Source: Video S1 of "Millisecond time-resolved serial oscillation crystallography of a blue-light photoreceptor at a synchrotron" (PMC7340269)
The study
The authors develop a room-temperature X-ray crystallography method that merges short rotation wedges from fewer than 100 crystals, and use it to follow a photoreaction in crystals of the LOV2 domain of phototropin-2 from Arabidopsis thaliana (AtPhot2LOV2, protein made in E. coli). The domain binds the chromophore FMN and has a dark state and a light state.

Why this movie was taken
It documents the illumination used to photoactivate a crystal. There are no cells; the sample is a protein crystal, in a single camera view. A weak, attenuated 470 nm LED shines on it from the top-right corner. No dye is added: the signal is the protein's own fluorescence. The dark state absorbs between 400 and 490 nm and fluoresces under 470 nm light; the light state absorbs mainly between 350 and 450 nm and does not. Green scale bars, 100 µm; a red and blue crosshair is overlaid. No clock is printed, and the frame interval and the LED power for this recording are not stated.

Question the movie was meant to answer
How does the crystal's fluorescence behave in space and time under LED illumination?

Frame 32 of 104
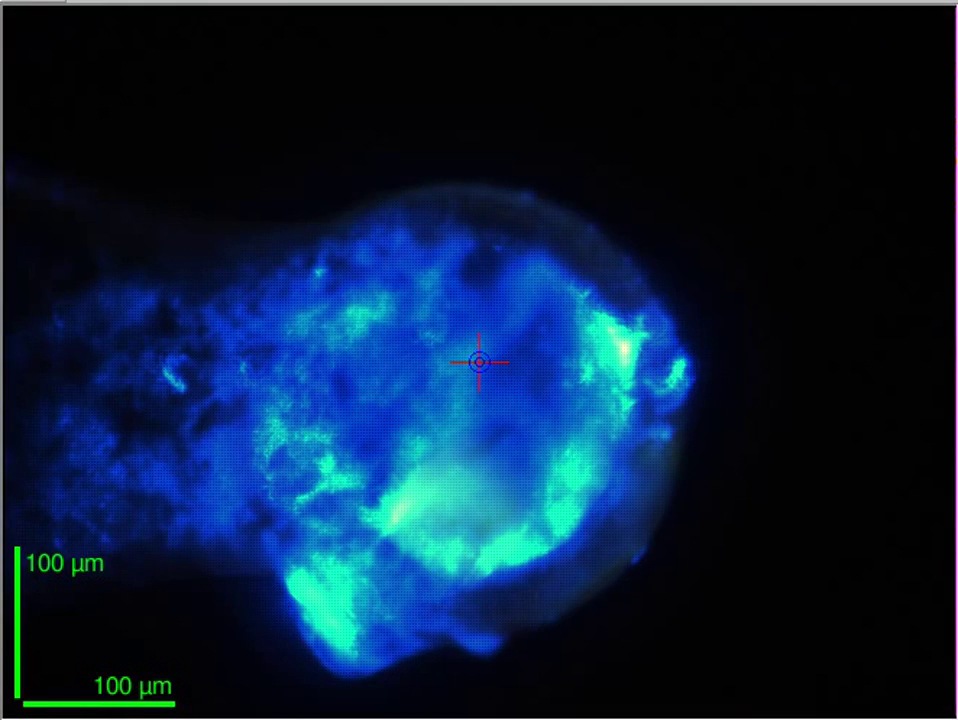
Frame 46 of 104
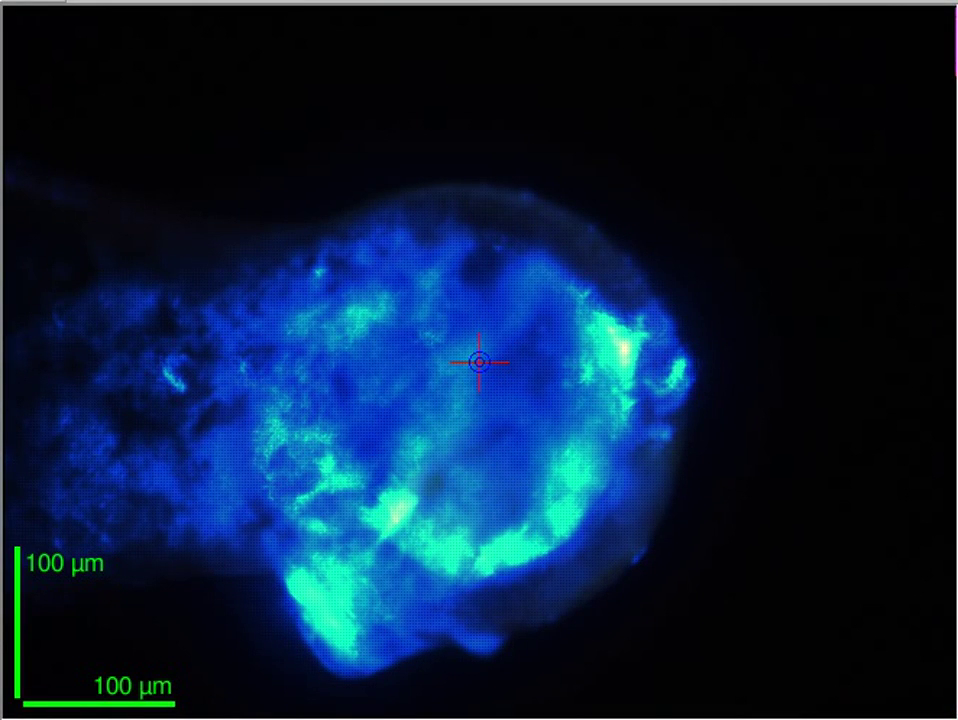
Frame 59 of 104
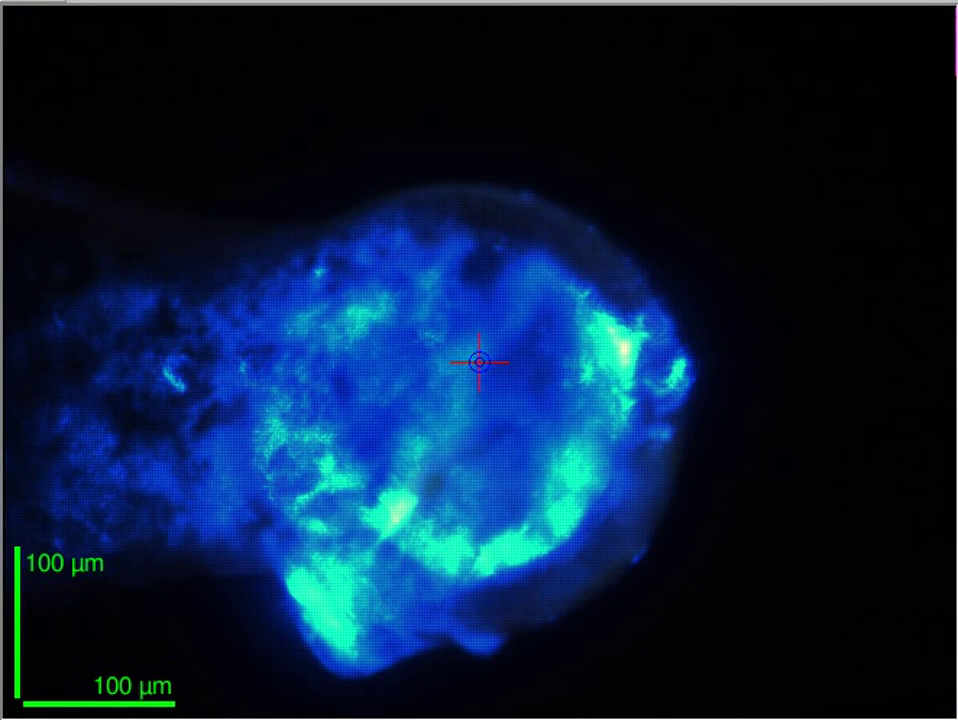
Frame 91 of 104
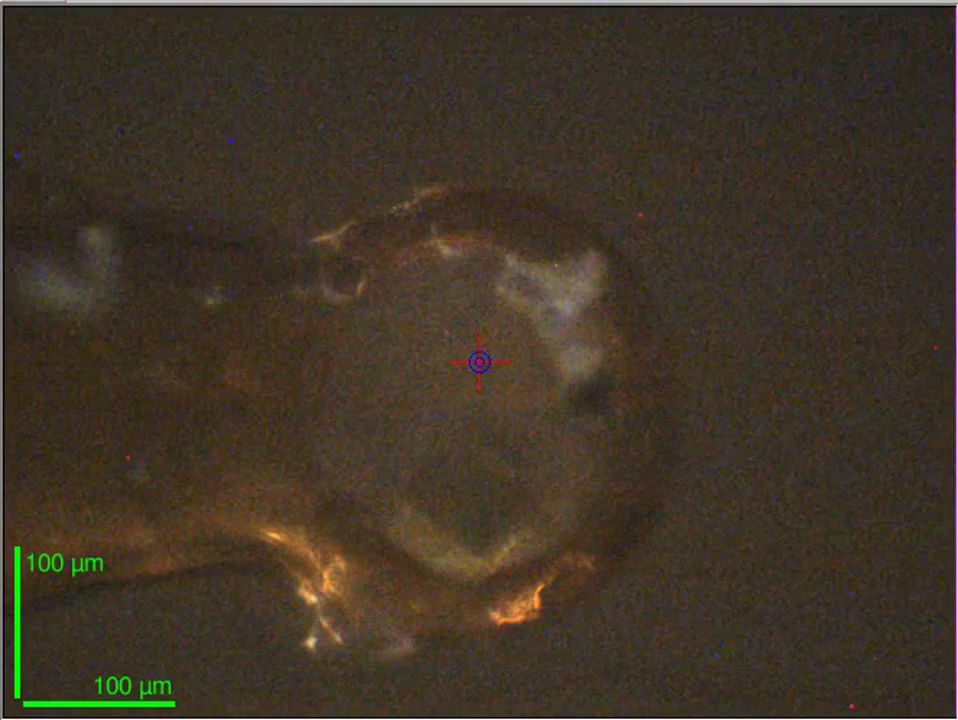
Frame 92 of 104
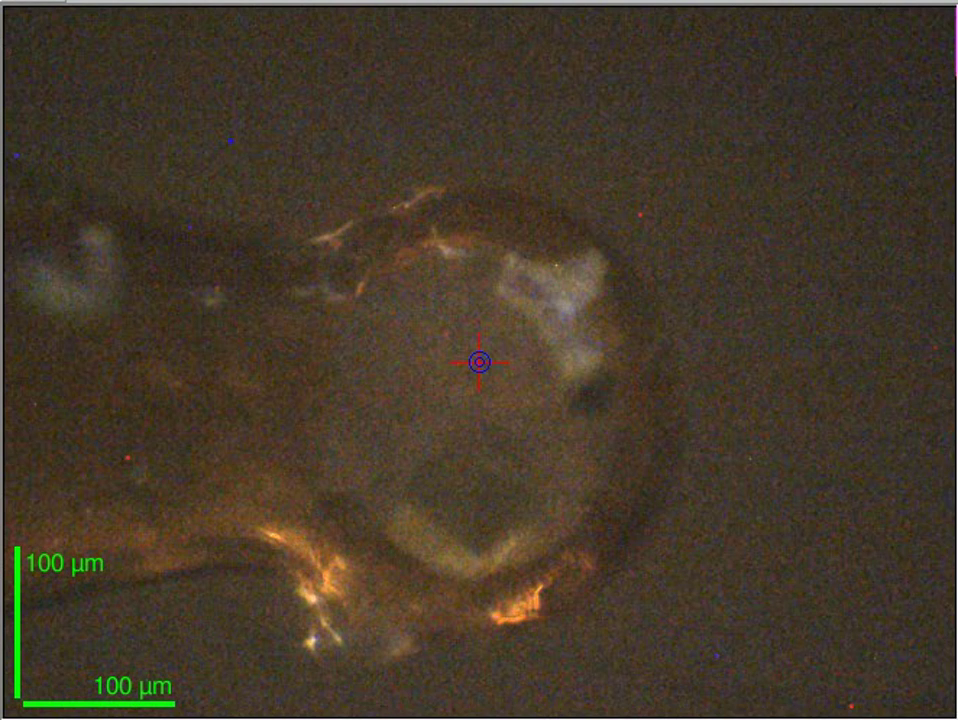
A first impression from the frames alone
The crystal looks more fully converted than 60–90% adduct occupancy would suggest. Seen: at the plateau the once-opaque core passes nearly as much lamp light as the neighbouring loop, almost no crystal-shaped emission remains, and after the LED goes off most of the tint is missing. Inference: this crystal starts optically thick (apex emission falls to about a third over roughly 25 µm), so fluorescence should not fall in proportion to the dark state. If 10–40% of molecules stayed in the dark state, a crystal roughly 100 µm across should still absorb a substantial share of the 470 nm light and emit visibly. The near-absence of both suggests an unusually small dark-state fraction here. Alternatives: some ground-state-like molecules in diffraction data are made by X-ray cleavage of the adduct (X-ray-induced cleavage is known in LOV crystals); they are non-fluorescent; the lamp intensities differ; or flavin has bleached. The movie cannot choose, and notes measured emission relative to its own final level, so the absolute residue is untested.

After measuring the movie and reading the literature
LED converts crystal almost fully, as paper says
Under blue light the one filmed crystal of this plant light-sensor protein loses nearly all its glow and most of its yellow tint, which fits the authors' own statement that spectroscopy shows about 100% conversion while X-ray models show about 70%.

The crystal contains a plant blue-light sensor whose unconverted form is yellow and fluorescent; the converted form does not glow under 470 nm light. The first reader saw little glow or tint at the plateau and asked whether this crystal is more fully converted than the 60-90% known from diffraction.

What cannot be tested comes first. The movie has one crystal, no clock, no stated power, no emission filter and no diffraction, so it gives no adduct occupancy and no cause for any mismatch.

What is seen mostly supports the reader. In red, the least contaminated channel, residual emission is below 20% of its own peak in 39 of 41 usable crystal tiles, after comparison with empty-loop tiles of similar green level; the median is 5%. The same measure readily sees the emission at its peak. Under white light the core tint falls from 0.127 to 0.026 optical density units, and the crystal outline largely vanishes from the tint map.

Several measurements go the other way. Two of 41 tiles, beside a bright left-corner spot, keep 42-48%; 33 of 41 sit slightly above the median background, so a small residue may be real. The lower band keeps about half its tint, though beside a coloured rim. The plateau starts near frame 53-59, not 39. Blue is clipped near 195, so the reader's lamp-light comparison is unsafe.

Near-complete conversion is unsurprising. Build-up takes about 0.9 s at 3.2 µW and recovery in crystals about 40 s. If the movie's power was similar, simple balance leaves one or two percent dark. That is inference.

The source paper, the nearest known work, already makes the point. It cites Video S1 for activation of all molecules and names the discrepancy: about 100% by spectroscopy against about 70% by crystallography. It allows for some X-ray reduction and favours refinement bias. Figures 1, 5 and S2 show the spectra and occupancy plateaus. The 60-90% figure belongs to a later study in which crystals varied; earlier work shows X-ray loss of the adduct.

What is left is a rough, unplotted limit on leftover emission in one crystal. Refinement bias and X-ray cleavage remain untested here, and bleaching is opposed only by spectra from another crystal. The other movies offer no optical control. Verdict: real, ordinary, and already stated by the authors.

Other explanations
1. Refinement overestimates the dark state at 2.75 Å: the authors' favoured explanation of 70%. About 50% as main cause; untested by the movie.

2. X-rays cleave the adduct. The authors cannot exclude a small fraction. For: room-temperature adduct life-dose 49 kGy against 115-162 kGy used. Against: no major loss of bond density in the maps, and the life-dose is mixed with thermal relaxation. About 35% as main cause; untested by the movie.

3. Different crystals, power and timing. The 60-90% comes from the 2022 paper, crystals lit at least 1 min, with occupancy varying between crystals. It is not a value for this crystal. A certain caveat, and it could by itself explain a difference.

4. Flavin bleaching. It also removes tint and glow. Tint does not return in frames 91-104 (core OD 0.04 to 0.01), which is compatible with bleaching, but without a clock decides nothing. Against: 390 nm adduct absorption rises as 450-475 nm falls in another crystal. About 5%.

5. Camera saturation makes the core look clear: true for blue, not for red or for the white-light tint. Rejected as the whole explanation.

6. 10-40% dark state hidden in plateau haze: 30-40% is disfavoured in 39 of 41 tiles, about 10% is not excluded, and the left-corner tiles are undecided.

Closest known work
PMC7340269 (source, opened): nearest. Same protein, same mismatch, causes discussed. Left as new: only a rough, spatially resolved limit on leftover emission in the movie's single crystal.
PMC9634615 (opened): same protein in crystals; 60-90% light state under steady light, varying between crystals; 40 s recovery. Origin of the '60-90%'. No fluorescence comparison in the passages read.
PMC6608634 (opened): same protein; at 100 K X-rays return the adduct to the dark-state spectrum, and a first data set (24 kGy) is 50/50, attributed to photostationary equilibrium, which runs against assuming ~100% conversion everywhere; room-temperature life-dose 49 kGy.
Three searches listed no title or abstract opening that sets plateau fluorescence against adduct occupancy in LOV crystals; other hits not opened.

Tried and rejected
Blue as a transmission measure: clips near 195. Green alone: mixes lamp leakage and emission; core green ends above its start. Rightcore, spot and lower-band areas: rim glare or near-saturated green leaks into red; the plateau residue there is not interpretable, and 3 such tiles were set aside. 'Brightedge' area: lies below the crystal, discarded after mapping. Whole emission-mask mean (red 67.7 at f24, 33.3 at plateau): half remains, but it includes rim glare and the bright spot and has no background subtraction. Slow late decline over that mask (33.8 to 33.3): too small to interpret. Tint recovery after LED-off as a bleaching test: no clock, no rise.

